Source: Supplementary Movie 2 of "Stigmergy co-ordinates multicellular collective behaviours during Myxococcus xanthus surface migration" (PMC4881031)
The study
The authors grow the soil bacterium M. xanthus in the thin space between a glass coverslip and nutrient medium solidified with gellan gum, and use microscopy to ask how cells coordinate their movement across a surface. The species has two motility systems: gliding, and twitching, which is powered by extension and retraction of type IV pili.

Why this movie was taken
It is a higher-magnification view of the leading edge of colonies, to compare strains with both or only one motility system. Three panels: left, wild-type (DK1622); middle, G+T− (ΔpilA, gliding only); right, G−T+ (ΔaglU, twitching only). Phase contrast, no fluorescent marker. Colonies were grown at 30 °C, with interstitial cultures normally incubated for 24 h. One frame every 30 s for 2 h; the clock at lower left (h:min:s) runs from 00:00:00 to 01:59:30. Scale bar 50 µm.

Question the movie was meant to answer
How do cells at the leading edge move and arrange themselves over time, and does this differ between the three strains?

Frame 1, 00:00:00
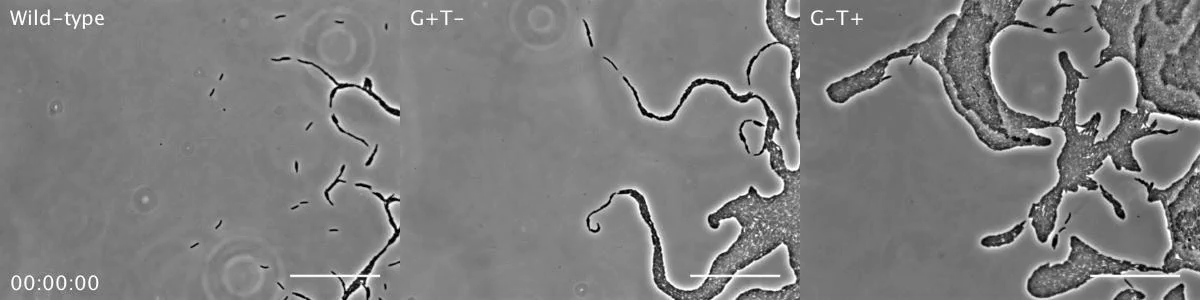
Myxococcus xanthus is a flexible, rod-shaped bacterium that spreads over surfaces without flagella, and here it is sandwiched between gellan and glass. From other work, gliding uses Agl–Glt complexes that grip the substrate and travel along the cell body, driven by the proton motive force, while the cell leaves a slime trail that others tend to follow. Twitching uses type IV pili, which extend from the leading pole, attach to the surface or to polysaccharide on neighbours, and retract. Cells periodically reverse by swapping their poles. Removing PilA (the pilin) or AglU (part of the gliding machinery) shows what each engine contributes at the colony edge.

After earlier growth, the three strains already differ. Wild-type cells scout ahead singly or in small groups, beyond thin branching strands. Gliding-only cells mostly line up in long, sinuous streams, one ending in a hook and another led by a few separate cells, as expected if they follow one another or shared slime. Twitching-only cells pack side by side into broad, blunt-tipped rafts with few loners; the close-up shows small clusters and a few isolated rods between them, consistent with pilus-dependent cohesion. One frame cannot show direction or speed, so whether these streams and rafts are advancing remains open.

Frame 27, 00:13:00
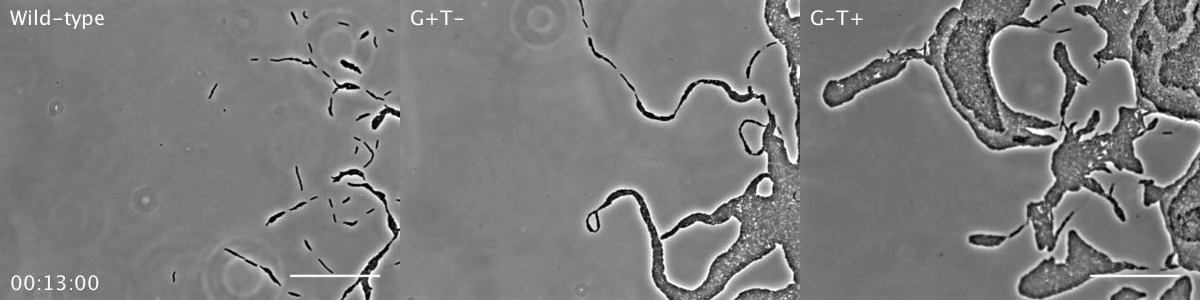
All three fronts are active, but they reorganise differently. Wild-type cells keep exchanging partners: the upper strand breaks into short groups and single cells, while other cells line up into new strands, including one near the lower edge of the front. Such rapid regrouping probably reflects gliding and pilus-based pulling working together, with frequent reversals.

Gliding-only cells move within persistent streams. The hooked tip curls onto itself and closes into a loop, a sheet's blunt lobe bends round to enclose a small gap, and another projection lengthens by roughly 25 µm until it meets the long stream. Cells in the upper side arc draw apart from about 00:04:00 and leave a faint phase-dark strip in the gap, probably deposited slime, and cells still line the same arc at 00:13:00. Following such trails would explain why paths last.

Twitching-only rafts advance only about 2–7 µm at their tips. Instead, cells draw apart at junctions: gaps open in the central raft and an upper finger thins at its base and nearly separates, perhaps because pilus retraction gathers cells into clumps. A similar faint strip runs beside loose rods near the lower raft, so trails are not exclusive to gliders.

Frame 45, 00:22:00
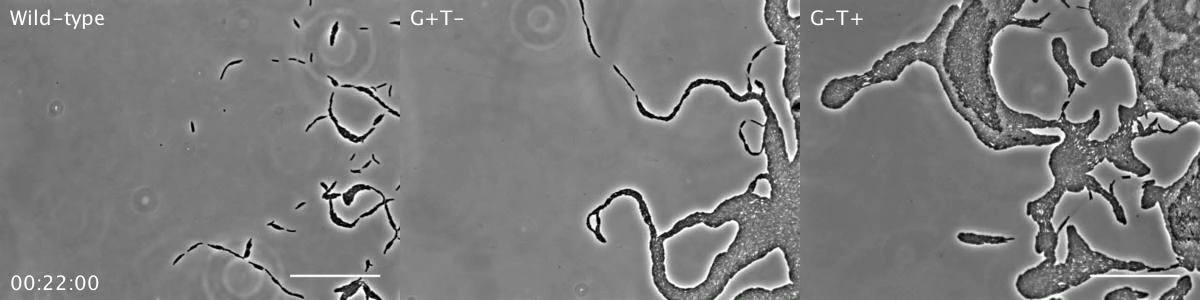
Wild-type cells move collectively without staying committed to one group. A thick bundle behind the scouts advances, curves back toward the edge strand and joins it by 00:22:00, its front covering roughly 50 µm in 9 min and forming a nearly closed ring; a short chain that had travelled alone apparently docks onto its side. Below, another bundle splits in two, then the parts touch again and curl. The lowest strand pushes about 25 µm outward. Cells probably align by contact and pilus adhesion, and perhaps by reusing slime.

Gliding-only streams largely keep their routes. The projection that met the long stream is now a thicker bridge, suggesting more cells have entered it, whereas the small side loop reopens, so closed loops are not necessarily stable. The separated tip cells still follow the stream's line.

Twitching-only cells mostly rearrange within rafts, whose blunt tips advance only 1–2 µm. One finger snaps off at its thin neck by 00:13:30 and becomes a compact island that nevertheless creeps about 6 µm outward. A small group then leaves the raft, crosses the gap at roughly 3 µm/min and joins the island's tail by 00:19:30. Small pilus-driven groups can therefore travel on their own, perhaps by pulling on deposited polysaccharide.

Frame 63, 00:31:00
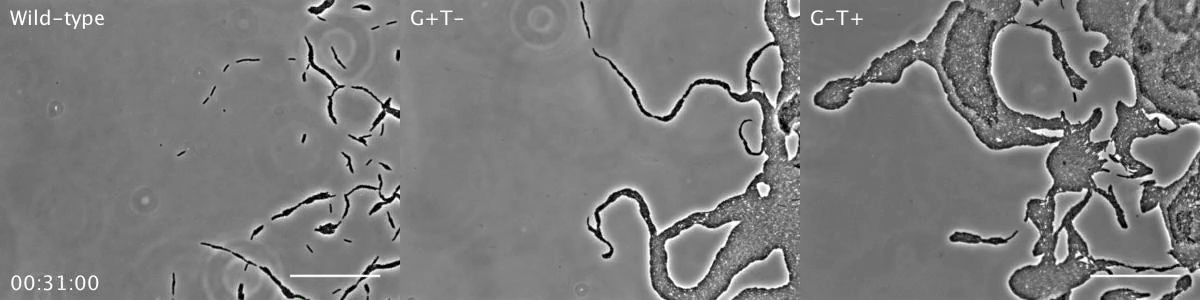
Wild-type cells keep dissolving and rebuilding groups. The ring sends a strand outward by 00:25:00, then opens at its inner side by 00:31:00, while the curled bundle below straightens into a line of clusters pointing outward. Several scouts now string along one curved route, the best hint yet of trail-following, though no trail shows on their route. The lowest strand loses its leading cells and stops advancing.

Gliding-only cells reinforce existing routes: gaps in the side arc and the upper stream fill. The hooked loop opens and its tip lengthens; a small group detaches by 00:26:00, touches again at 00:28:00, parts once more and is back in line by 00:31:00. At the rear of the sheet, a sharply bounded darker zone appears from about 00:24:00, probably cells stacked in a second layer.

Twitching-only cells can extend too, and not only between rafts. From about 00:25:00 a thin strand grows roughly 20 µm from the lower raft to the central one, while a nearby junction tears. The snapped-off island advances another 4–5 µm and stretches its tail back toward the raft without reaching it. Pilus retraction against neighbouring cells could both bridge and tear junctions.

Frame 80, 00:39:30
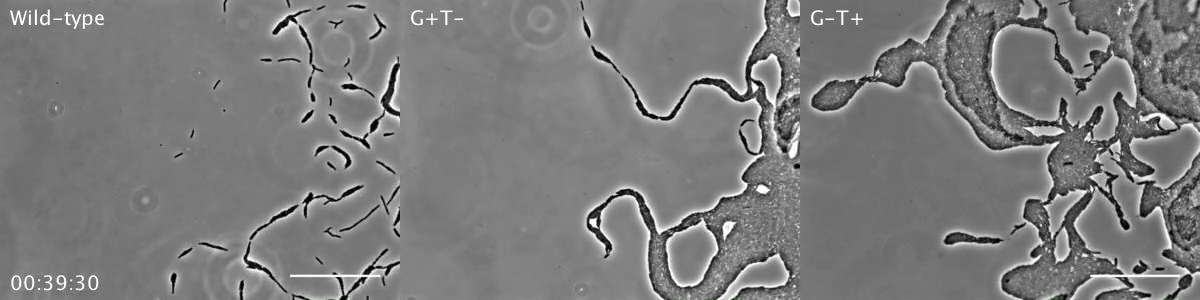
Wild-type scouts now give stronger evidence of trail-following: small groups on the curved route advance about 20 µm and line up with a farther cell along one path, at roughly 2–3 µm/min. Reused slime could guide them, though it is not visible on this route. Behind them, the lower line of clusters swings toward the lowest strand and joins it by about 00:36:30, making a V-shaped junction. The lowest strand's halt was only a pause: its tip pushes out again by 00:34:00, bends round, then breaks into short groups.

Gliding-only cells keep the long upper stream almost in place, while the sheet spreads outward against the bridge, leaving a small enclosed gap. The small side hook closes again, another reversible loop.

Twitching-only cells exchange contacts and cross open ground. Around 00:32:00–00:33:00 a single cell from the raft spans the gap to the outlying island and joins its tail. A thin strand at the lower right breaks by 00:32:30 and gathers into clumps, and the central raft's side junction rejoins, then tears again. A small dark patch forms inside the central raft by 00:34:30, probably cells climbing onto others. The lower raft and the island creep outward at about 0.4–0.5 µm/min.

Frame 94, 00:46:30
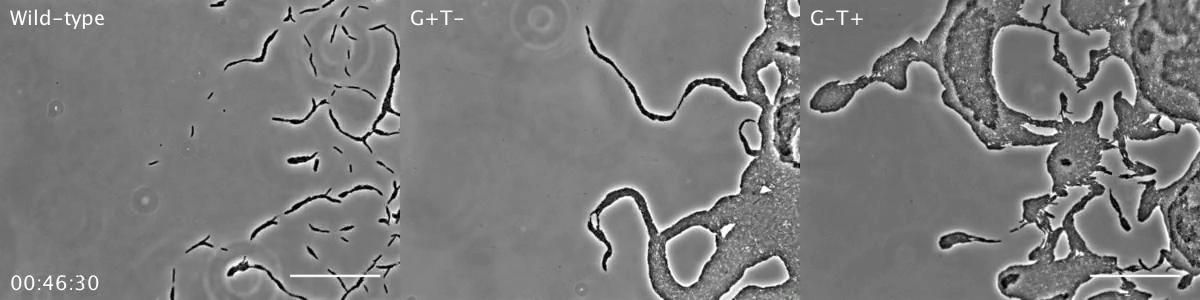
Wild-type cells keep turning loose groups into strands and back again within minutes. A line of short groups fuses into one bent strand by 00:42:00, creeps outward, and its rear links with a neighbouring arc by about 00:45:30, only to part by 00:46:30. The arched remnant gathers into a compact raft, while the V-shaped junction comes apart, leaving a blunt group and a separate outward-pointing strand. Scouts continue along the curved route at roughly 2 µm/min. Such docking and release probably combines gliding with pilus adhesion.

Gliding-only cells shed leaders and then repair their stream: the thin front cells pull away from about 00:43:00 and run on out of view by about 00:45:00, the gap behind the tip group closes by about 00:45:30, and the tip draws back some 5 µm, probably as its cells reverse along the same path. The side arc has broadened into a lobe of the sheet, whose small gap also narrows.

Twitching-only rafts barely advance, while the small outlying raft shortens into a teardrop and still shifts about 3 µm outward. A narrow group near the central raft becomes isolated, and the dark patch inside that raft grows. Pili may gather cells into clumps while weak links tear.

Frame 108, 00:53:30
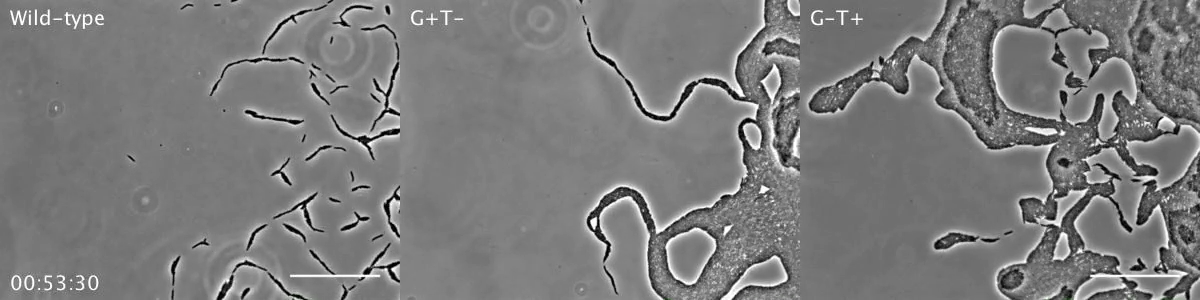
Wild-type cells now show that compact rafts are temporary too. The raft formed from the arched remnant sheds cells from its inner end from about 00:49:00; many line up into a new arc nearby, leaving only a few cells behind by 00:53:30. The long edge strand fuses, gains a side branch, then splits. The bent strand separates from its neighbours and shifts outward about 15 µm. On the curved scouting route, the lead scout continues at roughly 2 µm/min, while a cell behind it appears to turn back and meet the advancing upper strand. That suggests reversal along a shared path, probably slime-marked.

Gliding-only cells extend both existing tips by about 15 µm; both thin out as they lengthen, so the upper tip's earlier retreat was temporary. The small side hook closes into a loop again.

Twitching-only rafts keep nearly stationary fronts, but gaps open in the upper finger's neck and the teardrop's tail fragments, consistent with pilus pulling breaking narrow cell contacts.

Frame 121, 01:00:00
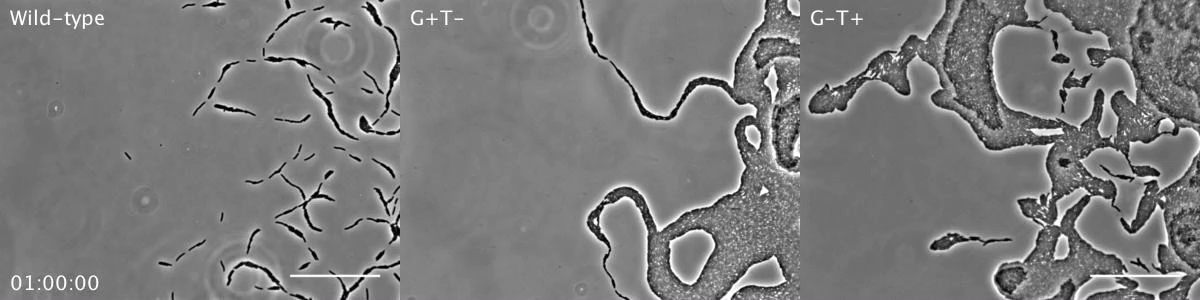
Wild-type cells keep merging and separating, and they now show both products at one junction. Cells in a side strand fold inward and gather into a compact knob by 00:58:00. The neighbouring arc pulls free by 00:59:00, but its other end has become continuous with the upper edge strand. Below, separate groups converge into a many-armed junction by 01:00:00. The bent strand's front advances roughly 15 µm while its rear breaks into short groups, so cohesion is not needed for outward travel. The outermost lone scout stops at about 00:57:30 and backs along its own line without turning round, a directly visible reversal. Probably cells glide, align on contact and adhere through pili, with reversals loosening groups; the knob may be a local jam.

Gliding-only cells keep their established paths. The hooked tip lengthens along its course and closes most of its gaps, and the side loop stays closed, consistent with followers reusing a route.

Twitching-only raft fronts remain almost stationary. Cells loosen within the upper finger's neck without severing it, the chain inside the large bay fragments further, and the teardrop's tail reconnects. This suggests that pilus-mediated contacts are continually broken and remade locally.

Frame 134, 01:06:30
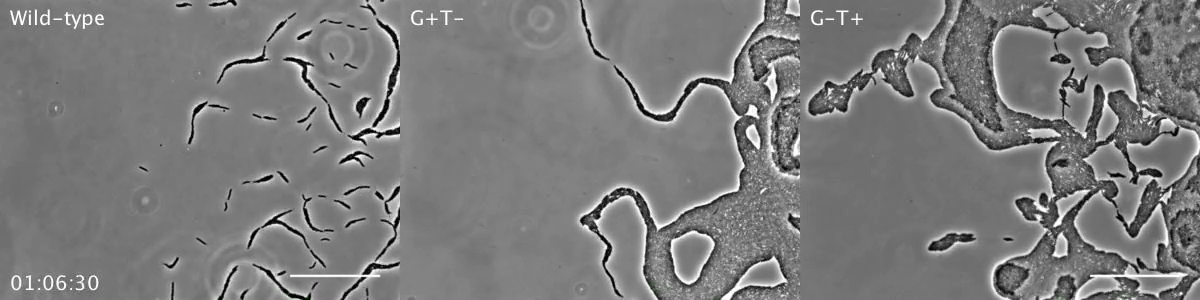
Wild-type cells take apart the many-armed junction within minutes, so it was a crossing point for moving groups rather than a stable clump. Its arms peel away from about 01:02:00; one blunt group moves off and meets other cells, making a small branched cluster by 01:05:30. The neighbouring arc thickens, joins the lower strand by 01:04:30 and touches the long strand by 01:06:30. The knob, now isolated, barely moves, as a local jam would. The lone scout that reversed keeps heading back toward the colony at roughly 2 µm/min, so the cells farthest out do not simply advance.

Gliding-only cells close the sheet's front: the broad upper lobe and the side loop grow toward each other and meet by about 01:06:30, sealing a bay and leaving small enclosed gaps. A pinhole in the sheet closes, while the upper stream thins to a narrow break near its tip.

Twitching-only cells pull apart. The upper finger divides into nearly separate clumps, and the teardrop loses its tail, leaving a compact island and a tiny remnant. Pilus retraction probably gathers cells into clumps and snaps thin links, with little outward travel.

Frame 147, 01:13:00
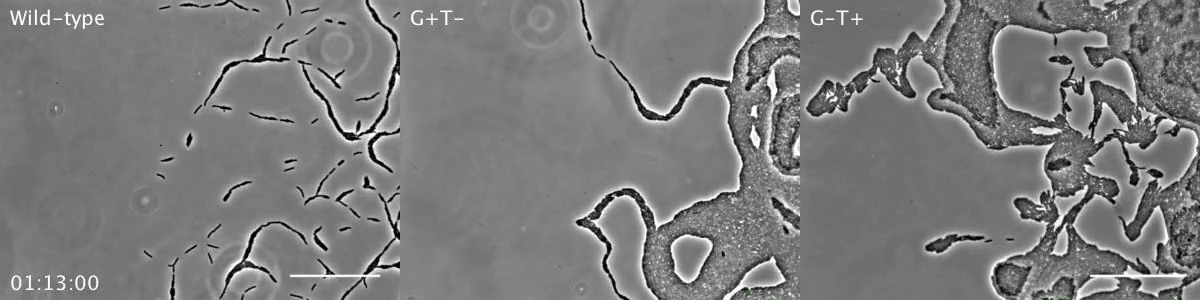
Wild-type cells dissolve the knob, so it was a short-lived jam rather than a stably cohesive clump. It unfolds by 01:07:30 and splits by 01:08:30. One group moves to the neighbouring arc and docks by 01:10:00–01:11:00, then lies free again; the other meets the junction below and separates by 01:13:00. Reversals or cells sliding past one another could release such jams. The small branched cluster also unravels: some cells thin into a single-file line that meets another group. The long strand gaps, then refills, while the outer strand extends and small groups run ahead. The lone scout keeps heading inward.

Gliding-only cells hold their routes; only single-file cells bridge the thinning upper tip, with transient gaps, consistent with followers sharing a path. The sheet's gaps narrow slightly.

Twitching-only cells relink some of the upper finger's clumps, and the outlying island draws out a tail toward its remnant. Both support reversible, probably pilus-mediated contacts, while raft fronts barely advance.

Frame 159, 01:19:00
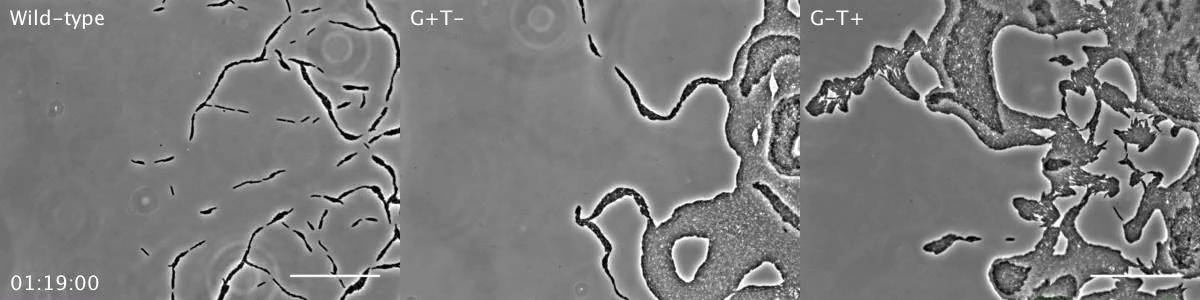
Wild-type cells rebuild the edge by lining up loose groups while their scouts keep exploring. Short groups join end to end into a strand that meets the upper junction, scattered cells lower down gather into a thicker line, and the upper strand's free end grows roughly 15 µm. Ahead of it, small groups move outward at about 2–3 µm/min, so the lone scout's earlier inward trip was not a general retreat.

Gliding-only cells pull apart at the single-file stretch of the upper stream by about 01:16:00–01:17:00. The lead group stays in line, and the stream's front behind it thickens as cells fill in. Without pili, little may hold cells together beyond a shared path. From about 01:15:00 a few cells also leave the hook's sharp bend in a new direction, forming a stub some 6 µm long by 01:19:00.

Twitching-only cells swap contacts. An upper raft meets a small clump by about 01:15:00, while its other end draws away from a small spiky raft. That raft's link to the central raft thins and snaps by 01:18:00, and a dangling strand docks onto another raft. Pilus pulling probably makes and breaks these links; outer fronts creep only 1–3 µm.

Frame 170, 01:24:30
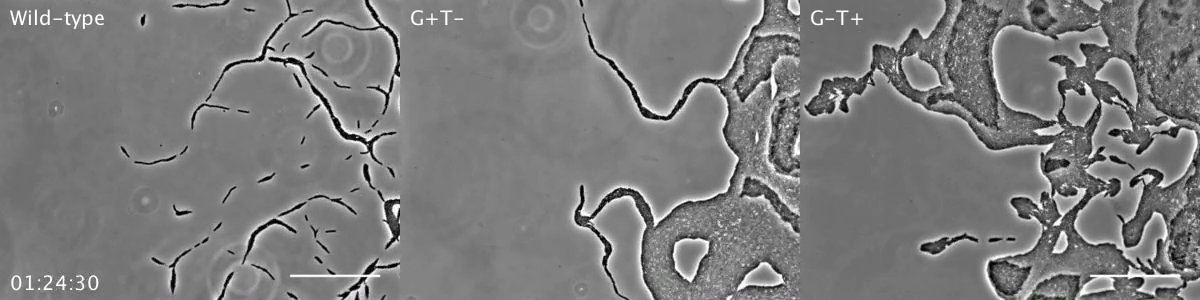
Wild-type cells reroute the edge within minutes. By about 01:21:00 cells bridge the gap between the long strand and the lower strand in a thin thread, while the long strand itself breaks and refills by 01:22:00. The thread then parts at its inner end, and its base thickens into a Y-shaped junction. The arc below tears from its parent strand. That strand's blunt end detaches and moves outward, so links can fail without stopping movement. Ahead, a group from the upper strand's free end apparently joins scouts in one curved chain.

Gliding-only cells close the upper stream's gap by about 01:21:00, showing that separation on a shared path is reversible. The stub at the hook's sharp bend grows about 12 µm more, to roughly 18 µm, as cells keep entering it, so a new route is opening on ground no cell has used in view.

Twitching-only cells build a lasting bridge: a lobe from the upper finger and one from the large raft behind it touch by 01:21:00 and merge, enclosing a cell-free space. The outlying island's tail breaks into fragments, while a small clump docks onto a raft. Outer fronts advance less than 2 µm, again consistent with pili mainly remaking local contacts.

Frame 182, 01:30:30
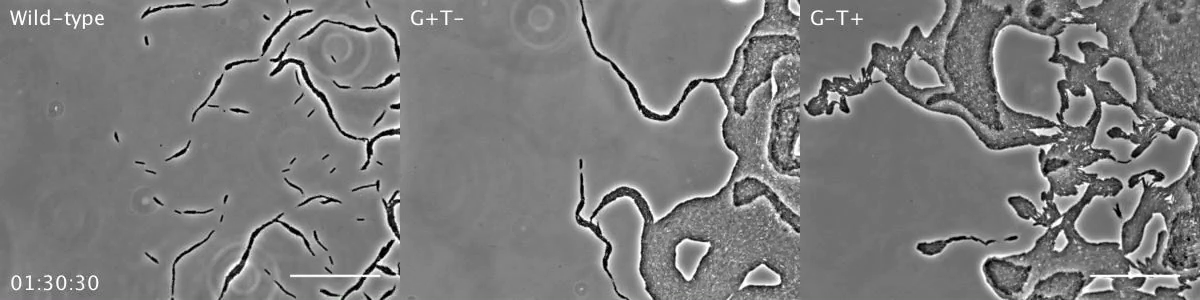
Wild-type cells again move between groups as strands release and reconnect. A thick free group reaches the Y-junction's stem by 01:26:30, while the long strand thins beside that junction and separates from the upper strand by about 01:28:30. The lower arc detaches from its thread by 01:27:30 and shortens. A small group travels inward at roughly 2–2.5 µm/min, bending into a hook and almost reaching the arc, so flexible cells can steer as a unit without reversing. Farther out, the scouts' curved chain splits by 01:25:30, so following was temporary. Beyond the upper strand, another strand extends outward along the line of a small lead group.

Gliding-only cells keep entering the hook's new projection, whose leading cells end about 12 µm farther out while it stays thin, and the arc behind it thickens. Such sustained growth makes a new shared route likely. Pili are not needed to found one.

Twitching-only cells rejoin the outlying island's fragments into a longer tail, probably through renewed pilus contacts, while the lower raft and the island creep outward by 2–3 µm.

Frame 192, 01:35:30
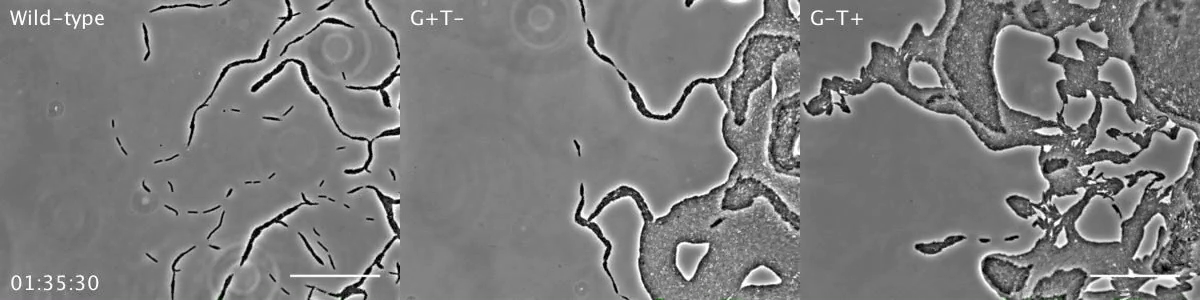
Wild-type cells keep opening and resealing their strands within minutes. The long strand breaks from the Y-junction by 01:33:00 and refills by 01:35:30, while the junction's stem parts by 01:34:00 and closes again. Below, the former arc divides by 01:31:30; its outer half meets the hooked group and joins the lower strand end to end by 01:33:00, lengthening it. That hooked group therefore becomes part of a strand instead of continuing alone. The upper strand's free end pushes out roughly 15 µm, partly by merging with scouts ahead. The outermost strand bends to follow its lead group, and its front part catches it by 01:35:30.

Gliding-only cells at the tip of the new projection detach by about 01:34:00 and carry on along its line, ending some 10 µm farther out. Like the earlier gap in the upper stream, this suggests that without pili, leaders easily outrun followers. The upper stream also thins toward its tip.

Twitching-only cells lose the island's rebuilt tail again: it shortens and leaves fragments that hardly move, consistent with pilus pulling snapping weak links. The rafts' outer fronts creep at about 0.1–0.2 µm/min.

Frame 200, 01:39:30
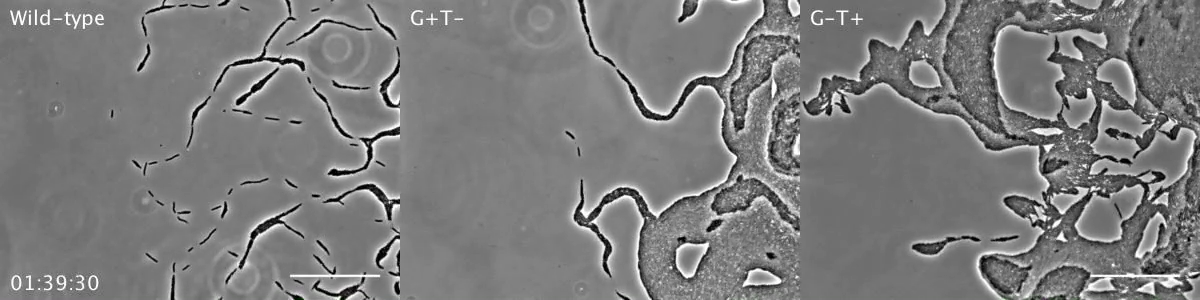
Wild-type cells re-form a link they had broken: the upper strand and the long strand meet again by about 01:38:00. The thick arm beside them pulls nearly free and shifts roughly 10 µm outward, and the lower strand's blunt end also pushes out. Ahead, a scout turns inward and meets small groups coming from the upper strand, so traffic runs both ways, probably through reversals on shared paths.

Gliding-only cells that left the projection now split into two small groups on nearly the same line, the leading one several micrometres farther out. The projection's own tip stays put, supporting weak cohesion without pili. The upper stream refills its gap, while the hooked limb breaks near its end. New small dark patches appear within the sheet, probably further cells stacking in a second layer.

Twitching-only cells redistribute contacts. One strand between rafts thins into beads as nearby clumps fuse into a thick bridge, and a thread across a bay shrinks to a single strand. The outlying island relinks its fragments into a tail by about 01:39:00, so that loss was also reversible. Pilus pulling probably drives both, while the island and lower raft creep outward by 1–2 µm.

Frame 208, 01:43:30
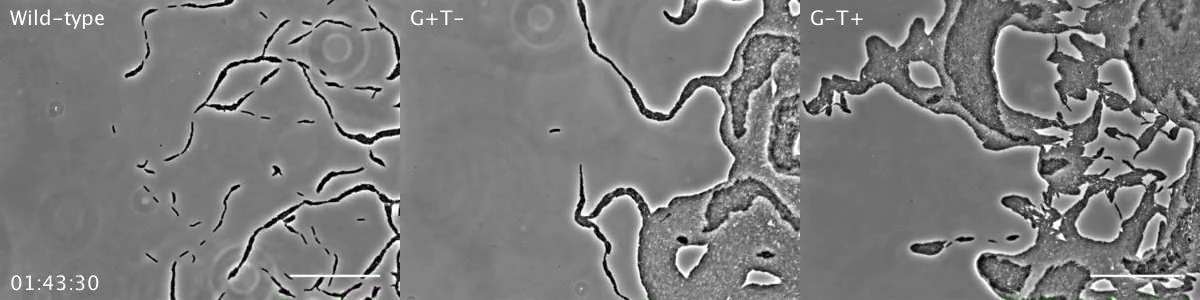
Wild-type cells turn loose ends into links again. The thick arm stretches outward and by about 01:43:00 meets the long strand, closing a loop, while the strand beyond that contact separates. Lower down, the edge strand and neighbouring arc fuse end to end by about 01:42:00; the blunt limb above detaches and moves toward them. Small groups converge into a star-shaped cluster, probably a brief crossing jam.

Gliding-only leaders now part ways: the front group turns sharply onto ground no cell has visited in view, whereas the group behind retraces the line back and is absorbed by the advancing tip. Cells on used ground thus keep to it, as slime-following predicts, while leaders with nothing ahead to follow are free to bend.

Twitching-only cells thin the recently formed thick bridge and push a pointed cluster into the lower bay, while a strand above breaks into clumps. The isolated rod-like group in that bay hardly moves, though the cluster is now within a few micrometres of it. The island's tail fragments again, and the island and lower raft creep outward by 1–2 µm.

